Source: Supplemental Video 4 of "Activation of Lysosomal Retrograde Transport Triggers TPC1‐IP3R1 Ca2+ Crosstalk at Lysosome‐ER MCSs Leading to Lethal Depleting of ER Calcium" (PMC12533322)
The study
The authors treat human acute myeloid leukaemia cell lines with the flavonoid compound LW-213 and examine calcium signalling, lysosomes, the endoplasmic reticulum and cell survival.

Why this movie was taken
The supplement describes only Videos 1 and 2, so the match is inferred. The single green channel and low magnification fit the description of Video 1: THP1 cells (a human leukaemia line) preloaded with Fluo3-AM, a calcium indicator that is brighter green when cytoplasmic calcium is higher, and followed during 9 h of treatment with 15 µM LW-213. It is not certain that this file shows treated cells rather than a control. Video 1 was taken on an Andor BC43 spinning disk confocal at 37 °C and 5% CO2, with a 20× objective. One panel, one field with many cells; scale bar 50 µm. No clock is printed, and the frame interval is not given.

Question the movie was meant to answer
Does the green calcium signal in the cells change over the recording, and if so when and in which cells?

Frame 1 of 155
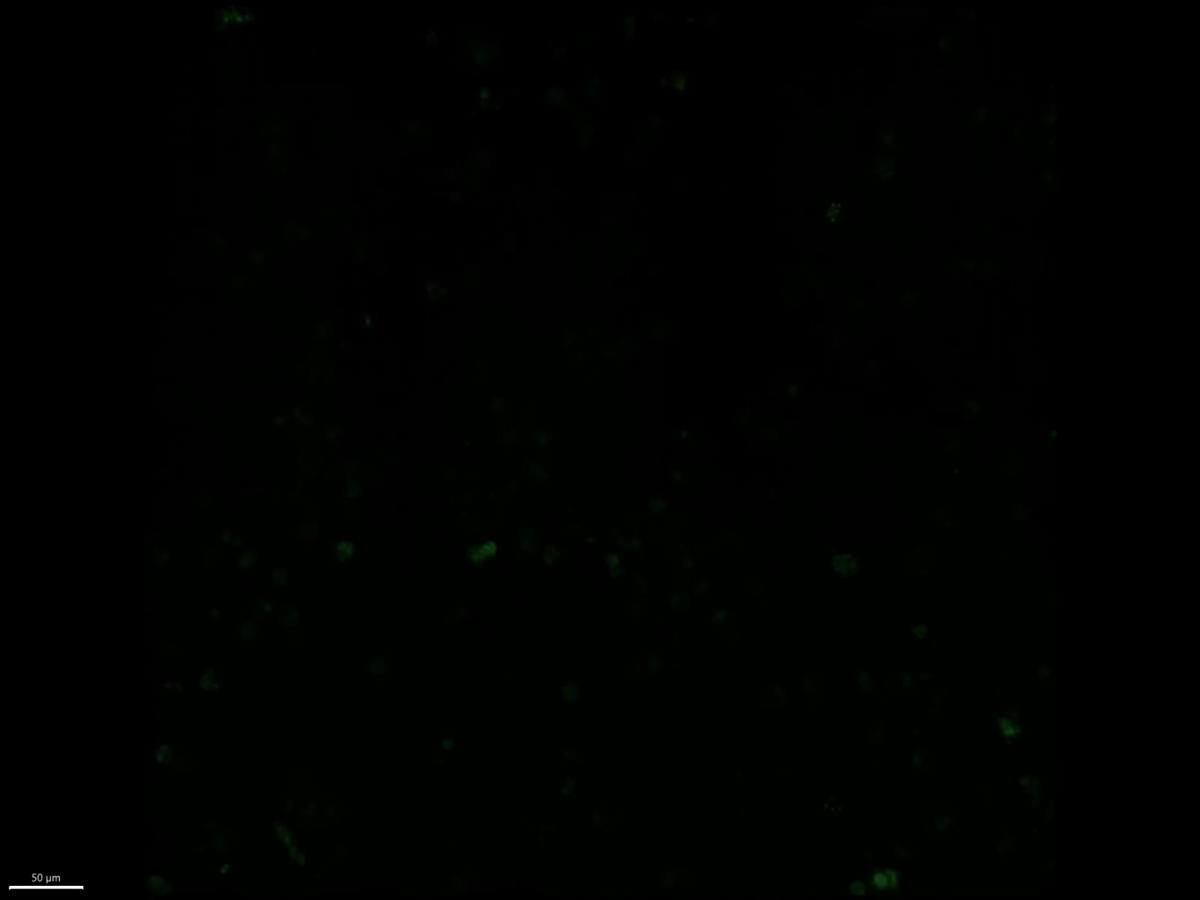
These are probably THP1 cells, human monocytic leukaemia cells that grow loosely in suspension, preloaded with the calcium indicator Fluo3. The dye enters as an AM ester and is trapped when esterases cut it. It is nearly dark until it binds calcium, so it mainly reports free calcium in the cytosol. In resting cells generally, that level stays near 100 nM because pumps in the plasma membrane and ER push calcium out or into stores, while lysosomes hold a smaller pool. Leak from the stores, or entry from outside, would raise Fluo3 signal, and a rise that is not cleared can stress mitochondria and the ER and lead to death. The experiment asks whether LW-213 upsets this balance over hours, if this is indeed the treated culture.

At the start most cells hold calcium low: dozens are barely above background. A scattered minority is brighter, including a touching pair near the middle of the field and a few cells near its lower edge, so the population is already uneven. These may be stressed or dying cells, or simply cells that loaded more dye, since Fluo3 is not ratiometric. Some cells show bright specks rather than even signal, which suggests dye caught in vesicles, possibly lysosomes, rather than a cytosolic calcium rise.

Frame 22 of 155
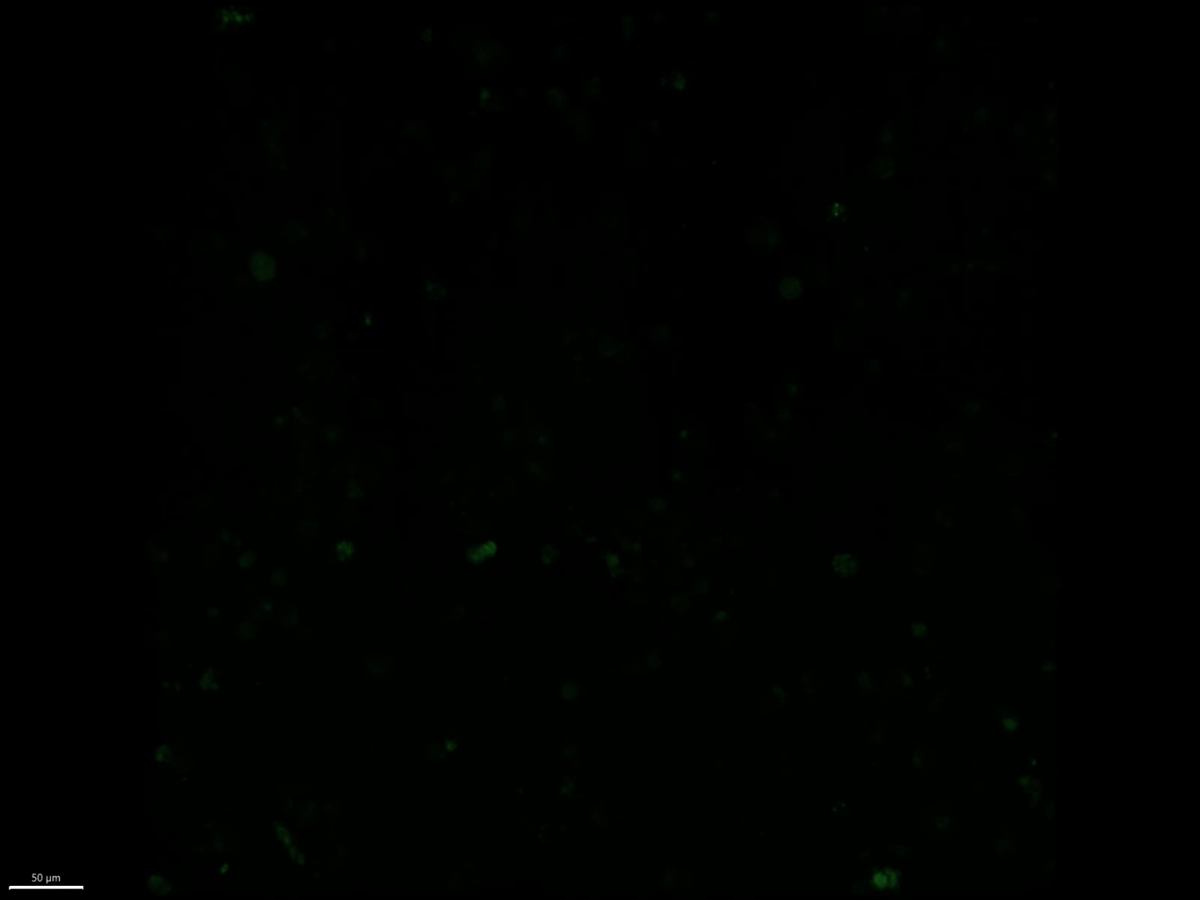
Cytosolic calcium appears to rise in single cells rather than across the culture. Two cells in the upper half, one toward each side, were dim or undetectable until around frame 15. By frame 19 both show a faint Fluo3 signal, and by frame 22 they are round and brighter, the left one more strongly. Their signal fills the cell evenly, unlike the specks in other cells, so it fits a rise in free cytosolic calcium, probably from store release or entry from outside. The left cell's lit body is about 18 µm wide at its faint stage, wider than the dim cell seen there before, which may mean swelling. A loose cell settling into focus could mimic both changes.

Most other cells stay low and brighten by less than a tenth, so there is no shared early calcium wave. The bright cell near the lower right edge dims and shrinks between frames 11 and 15, perhaps through dye loss, calcium clearance or a shift out of focus. The touching pair hardly changes, which argues against a brief calcium spike there.

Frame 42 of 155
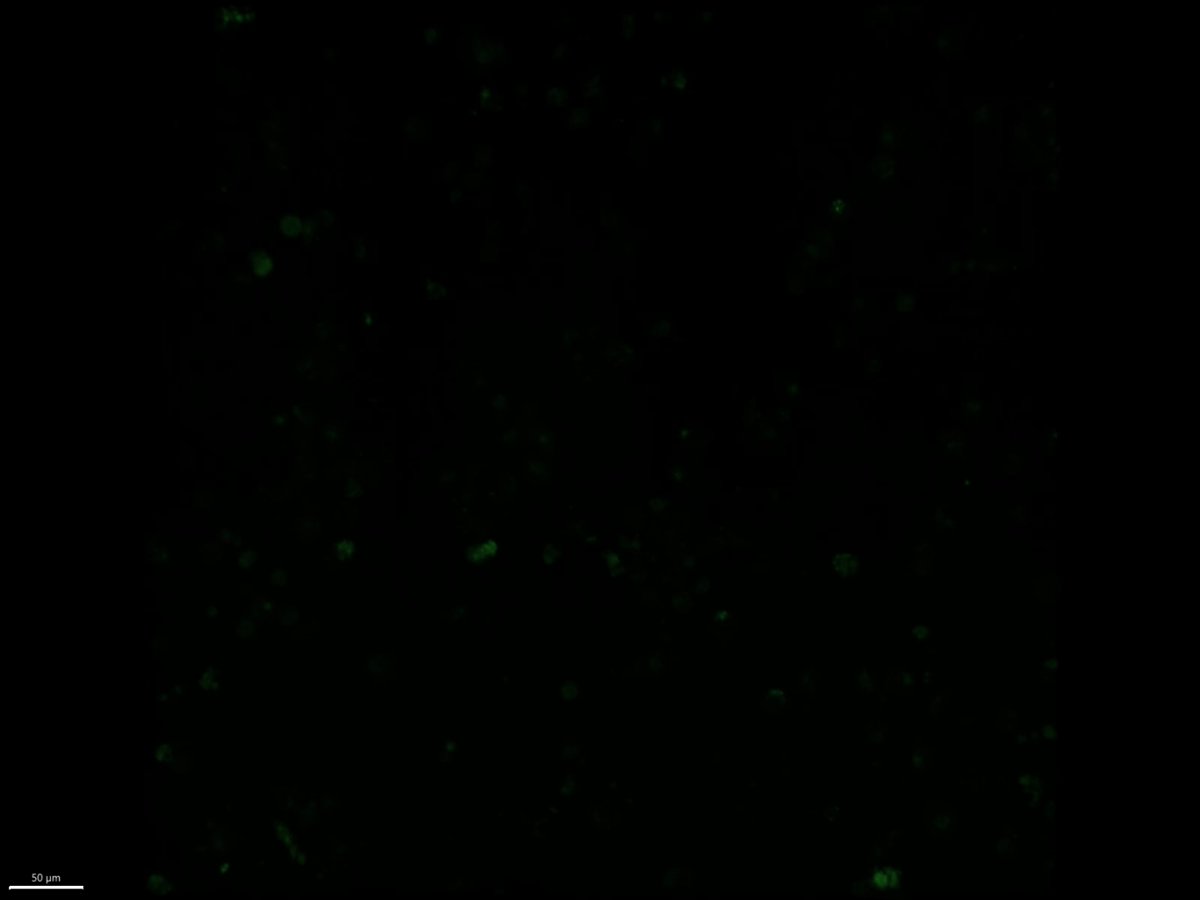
Single cells now pass through a calcium-high state one after another, and the time they spend in it differs widely. The right-hand cell from the last note keeps its even Fluo3 signal to about frame 27, then fades in steps and is only a faint trace by 39. A cell nearer the centre becomes round and evenly bright by frame 25, is more compact at 29 and is gone by 32. A lower cell flares with lobes around 25 and is down by 29, and another on the right appears at 39 and is weaker by 42. The left cell instead stays bright and becomes more compact, and by frame 42 a new bright round cell sits just above it. The lower-right cell that dimmed earlier disappears by 42.

Pumps may have cleared calcium in the fading cells, most plausibly the right-hand one, which fades slowly. Alternatively, their membranes may have ruptured and leaked dye, which would fit swelling, rounding and then a faint remnant; drift through focus remains possible.

Most cells show no such episode. Yet the typical stationary cell is now slightly brighter than at the start, by about a tenth, and so is the touching pair, which could be a slow shared calcium rise or a slow imaging or dye change.

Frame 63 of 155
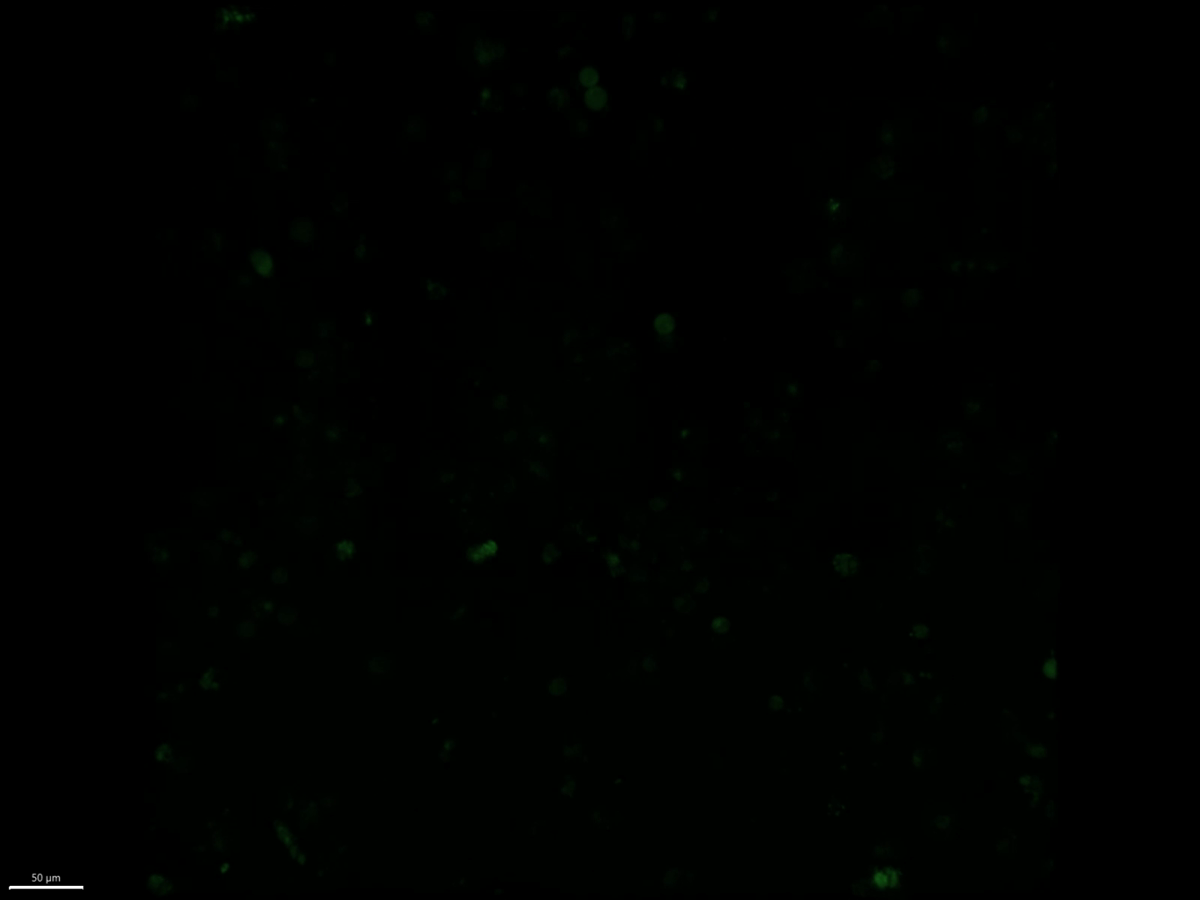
Individual cells are still entering the calcium-high state at different times, and two now show the whole course in place. A cell in the lower right held only a speckled cap of dye at frame 42. It showed a faint, wider outline at 45, filled evenly with Fluo3 signal by 49, was compact and bright at 53, and left a small, dim remnant from 56. A second speckled cell just above and to its left flared into a wide, round cell at 56. By 58 it had shrunk to a smaller round body that is still evenly lit and brighter than before the flare. Because both were visible beforehand and stayed at the same spot, the focus drift I raised earlier is less likely for them.

Spread from specks to the whole cell fits a cytosolic calcium rise, though vesicles releasing trapped dye could add to it. The first cell's remnant favours membrane failure and dye loss. The second keeps much of its dye, so partial clearance or incomplete leakage is as likely there; neither is proven without a death marker.

By frame 63 a touching pair near the top has brightened together, perhaps by chance or shared stress, and single cells above the centre and at the right edge have too. Beneath these episodes, the typical cell has crept up by nearly a fifth since the start.

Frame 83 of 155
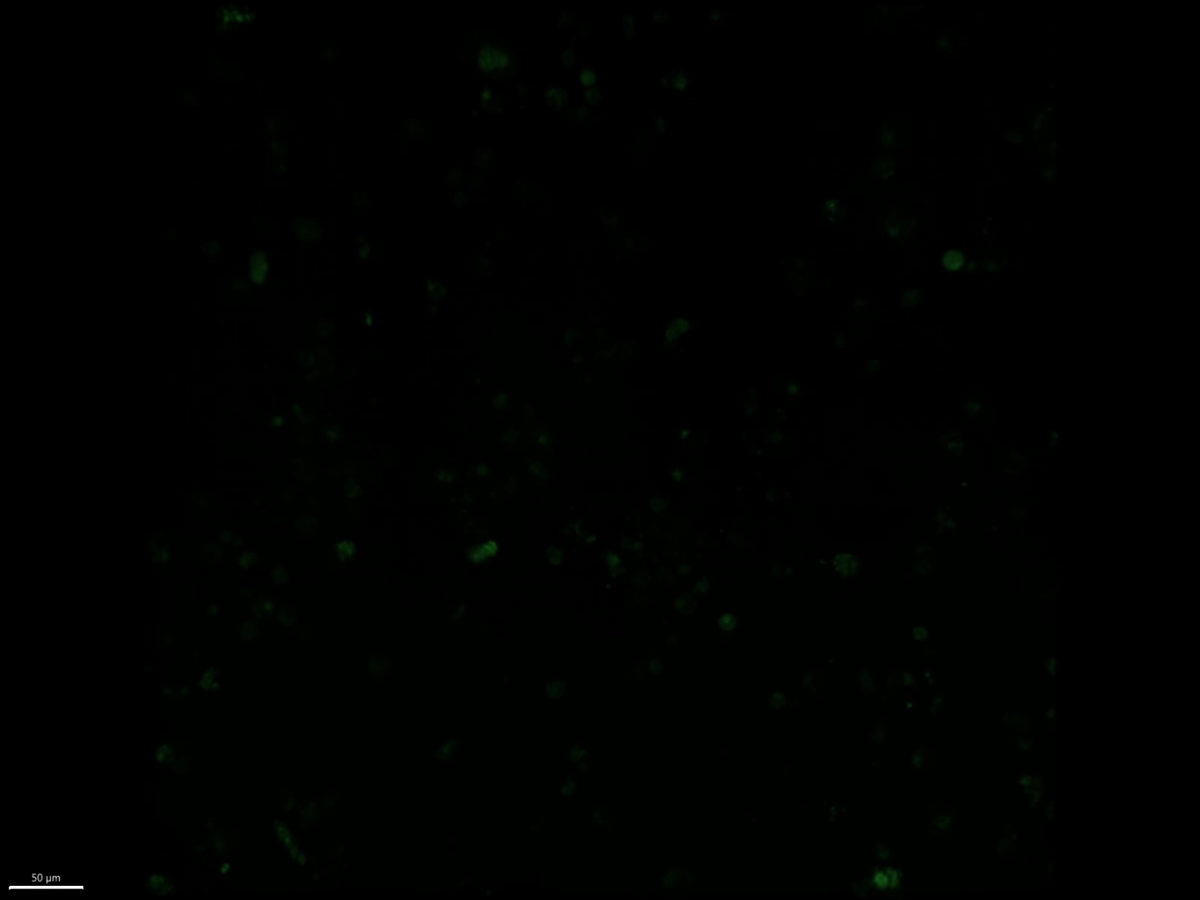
Cells continue to enter the calcium-high state one at a time, and most leave it quickly. Both cells of the upper touching pair shrink while still bright at frame 66 and then fade, the lower by 70 and the upper by 73. Because they brighten and fade almost together, a shared trigger is plausible, though one pair proves little. The upper cell then brightens again by 80–83 at about half its first peak while the lower stays dim, so it kept dye and had not simply ruptured. The right-edge cell fades by 66 to a faint remnant. Farther up on the right, a cell visible only as a speck fills with even Fluo3 signal by frame 80 and brightens by 83, repeating the speck-to-whole-cell course. A broad, hazy cell near the top brightens more slowly.

The cell above the centre dims by 66 and stays faint, but signal returns there from about 80, two-lobed by 83. This may be the same cell or a faint neighbour. The upper-left cell stays bright but lengthens.

Away from these episodes the culture is not flat: the typical stationary cell is about a quarter brighter than at frame 1, and the middle pair has risen about as much. So slow, shared brightening runs beneath the single-cell events; it may be calcium, or dye loading and imaging drift.

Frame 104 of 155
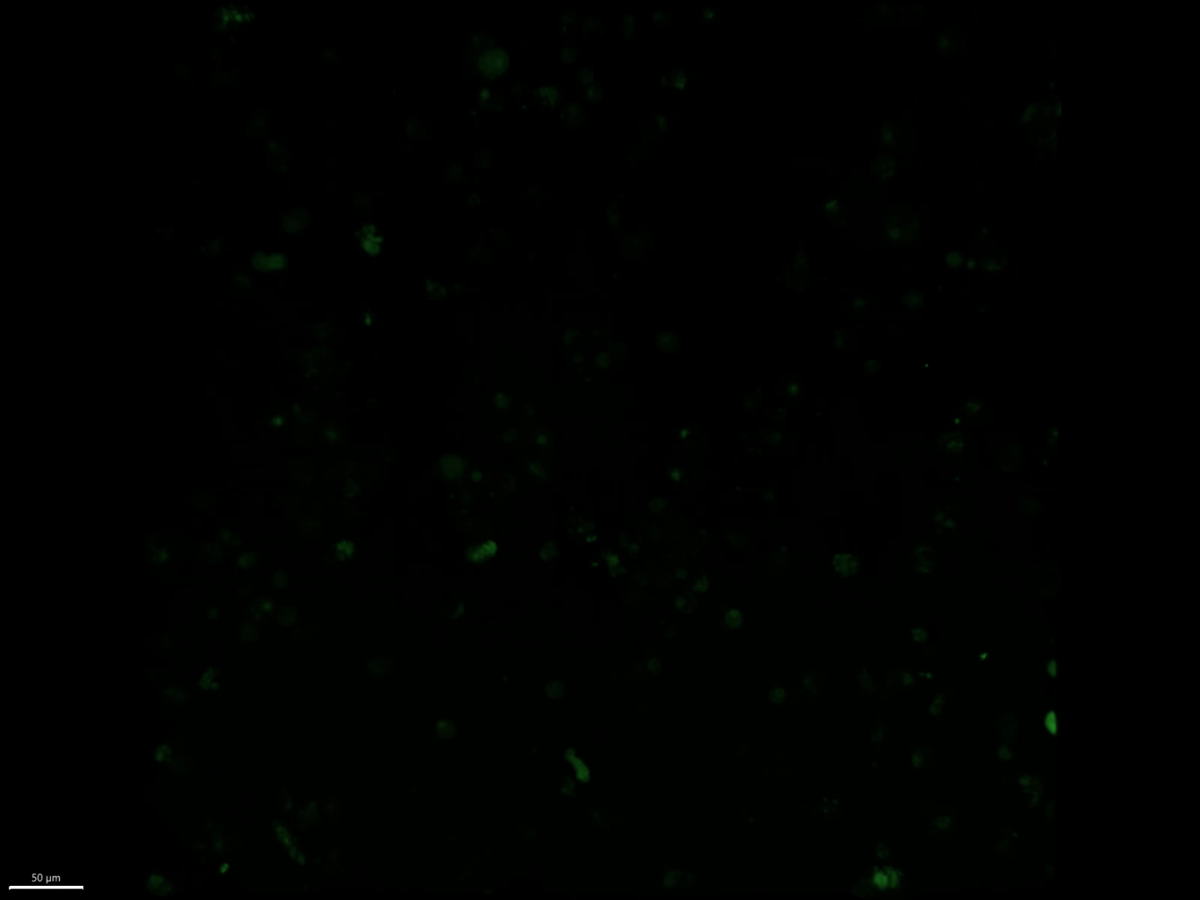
Cells keep entering the calcium-high state singly, and the largest episode is in the broad, hazy cell near the top. Its Fluo3 signal roughly triples by frame 87, when it is wide and evenly bright. It halves by 90 but stays brighter than before frame 83, so it keeps dye and may clear calcium only partly.

In the upper left, a cell reduced to a speck until about frame 97 is round with diffuse signal at 101 and bright and lobed by 104. The lobes look like blebs, where membrane bulges off a contracting cortex, which would fit a dying cell, though a clump of neighbours could look similar. Two cells near the centre flare at 93 and 97 and are each faint by the next view, while the right-hand cell from frame 80 stays bright to 90, then shrinks to a weaker round body. A lower cell is wide at 87, compact at 90, dimmer at 93, then bright and elongated by 104; either its calcium rises again or its faint neighbour joins in.

The upper-left elongated cell stays bright while turning, so it retains dye. Newly bright cells near the centre and right edge extend the staggered pattern. The typical stationary cell is now about a third brighter than at frame 1, so the slow shared rise continues.

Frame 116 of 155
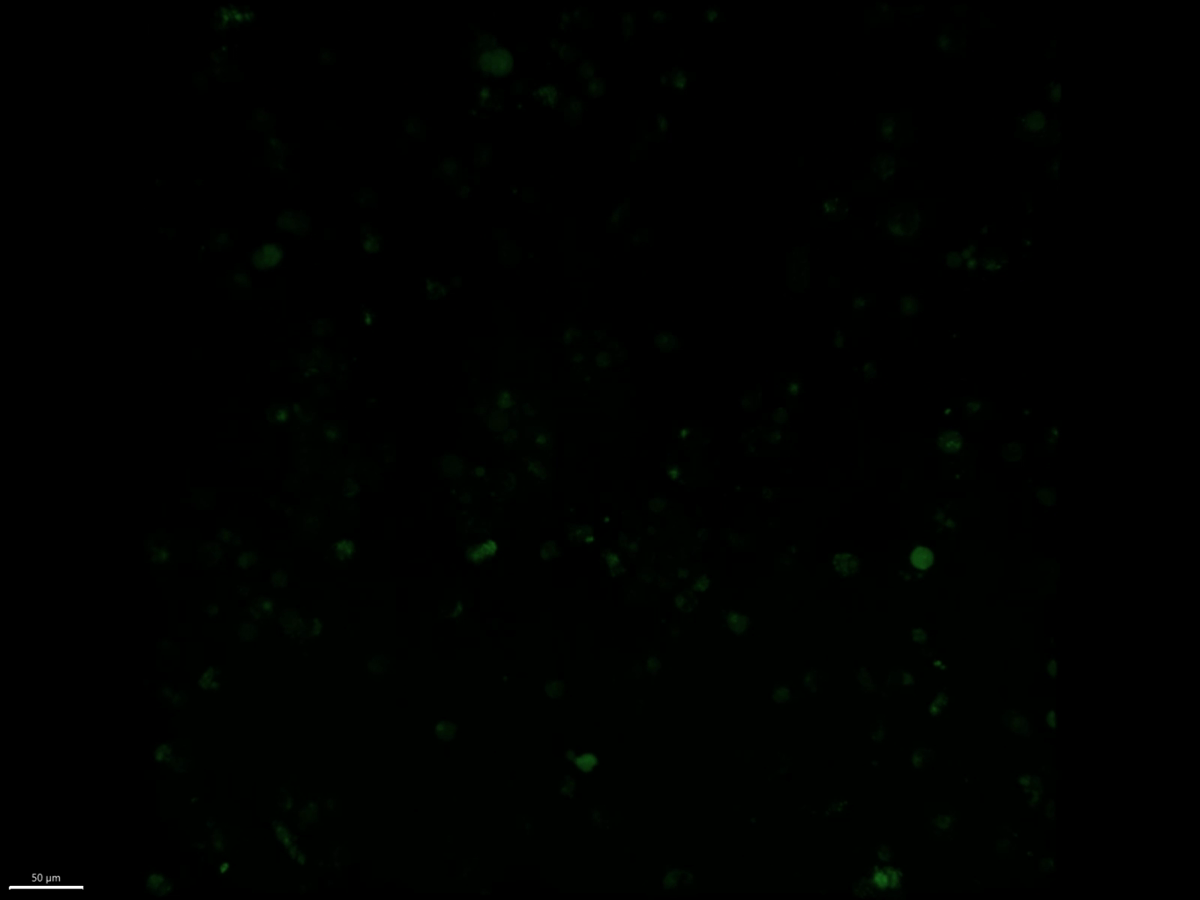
Calcium-high episodes continue cell by cell, and one cell on the right shows the rise as a slow ramp. It is faint and mottled until frame 106, slightly brighter by 110, evenly filled by 112, and the brightest round cell in its area at 116. A climb over about ten frames, with dye spreading through the whole cell, suggests that calcium leak or entry gradually outpaces the pumps, rather than a brief signalling spike. If the movie does span 9 h, the climb took roughly half an hour. It has not yet faded.

The lobed upper-left cell collapses to a small, dim remnant by frame 106. Such a fast joint loss makes the clump of neighbours I considered less likely and favours a blebbing cell losing dye. The brightest right-edge cell fades more gradually and is small and weak by 116.

Two long-bright cells, the elongated ones at upper left and below centre, become rounder yet keep their signal, so their membranes probably still hold dye. The middle pair has crept up by about a third since frame 1, and the typical stationary cell by nearly two fifths, so the scattered episodes sit on a slowly rising culture.

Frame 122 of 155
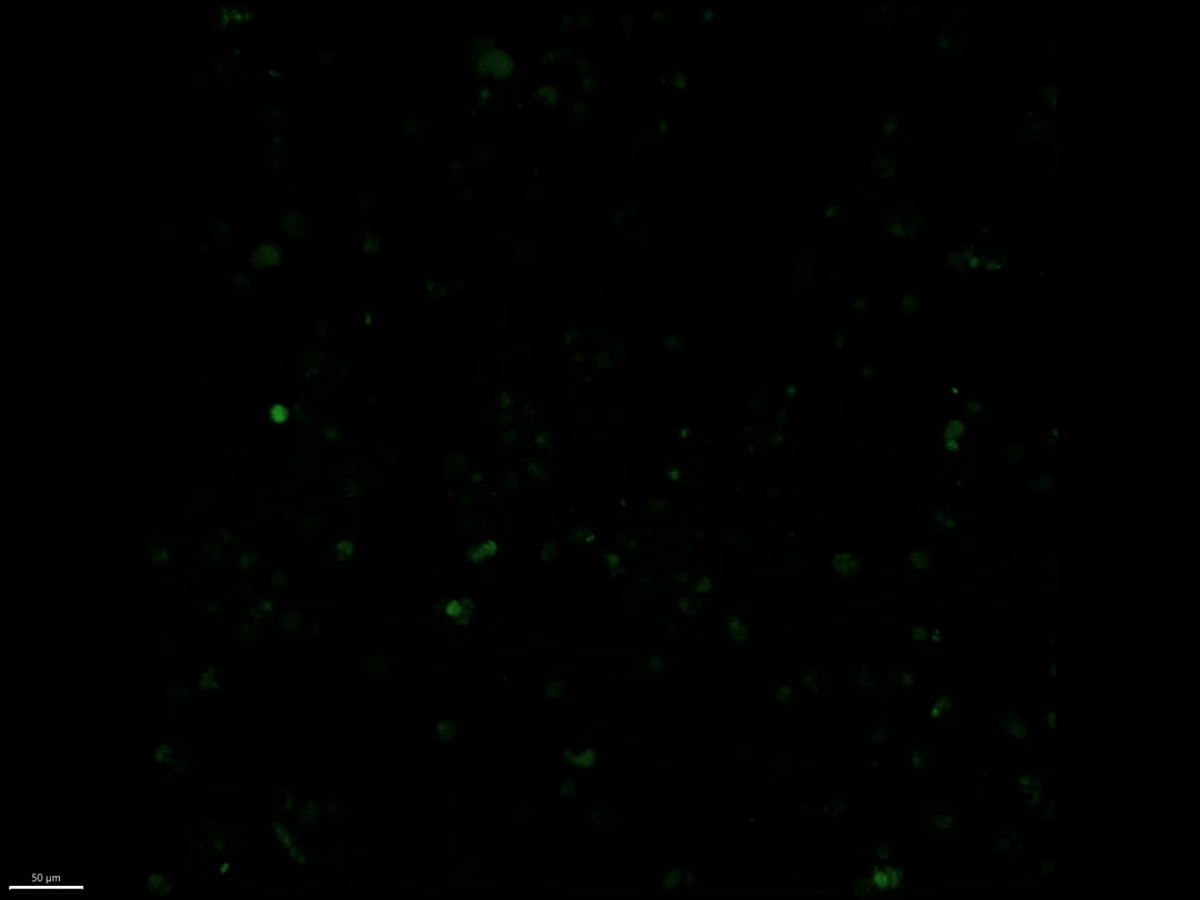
Cells are still entering and leaving the calcium-high state independently, and the rise can be abrupt as well as gradual. At the left, a cell with only a small patch of Fluo3 signal at frame 116 is round, evenly filled and bright by 118, and still bright at 122. It does this between two successive images, whereas the ramp on the right took several, so calcium probably enters or is released faster here, outrunning the pumps. The field refreshes only about every three frames, so the true speed is unresolved.

The ramp cell is compact and bright at 118 but small and dim by 122. A slow climb followed by quick loss and shrinkage fits membrane failure and dye leak, though calcium clearance is not excluded.

Below the middle pair, a thin speckled cell becomes a bright round body with speckled lobes by 122, either a blebbing cell or a cell brightening against a neighbour. The long-bright cell below centre bends into a crescent and dims, so its rounding was temporary. Most other cells have no sudden episode, but the typical one is now nearly half again as bright as at frame 1.

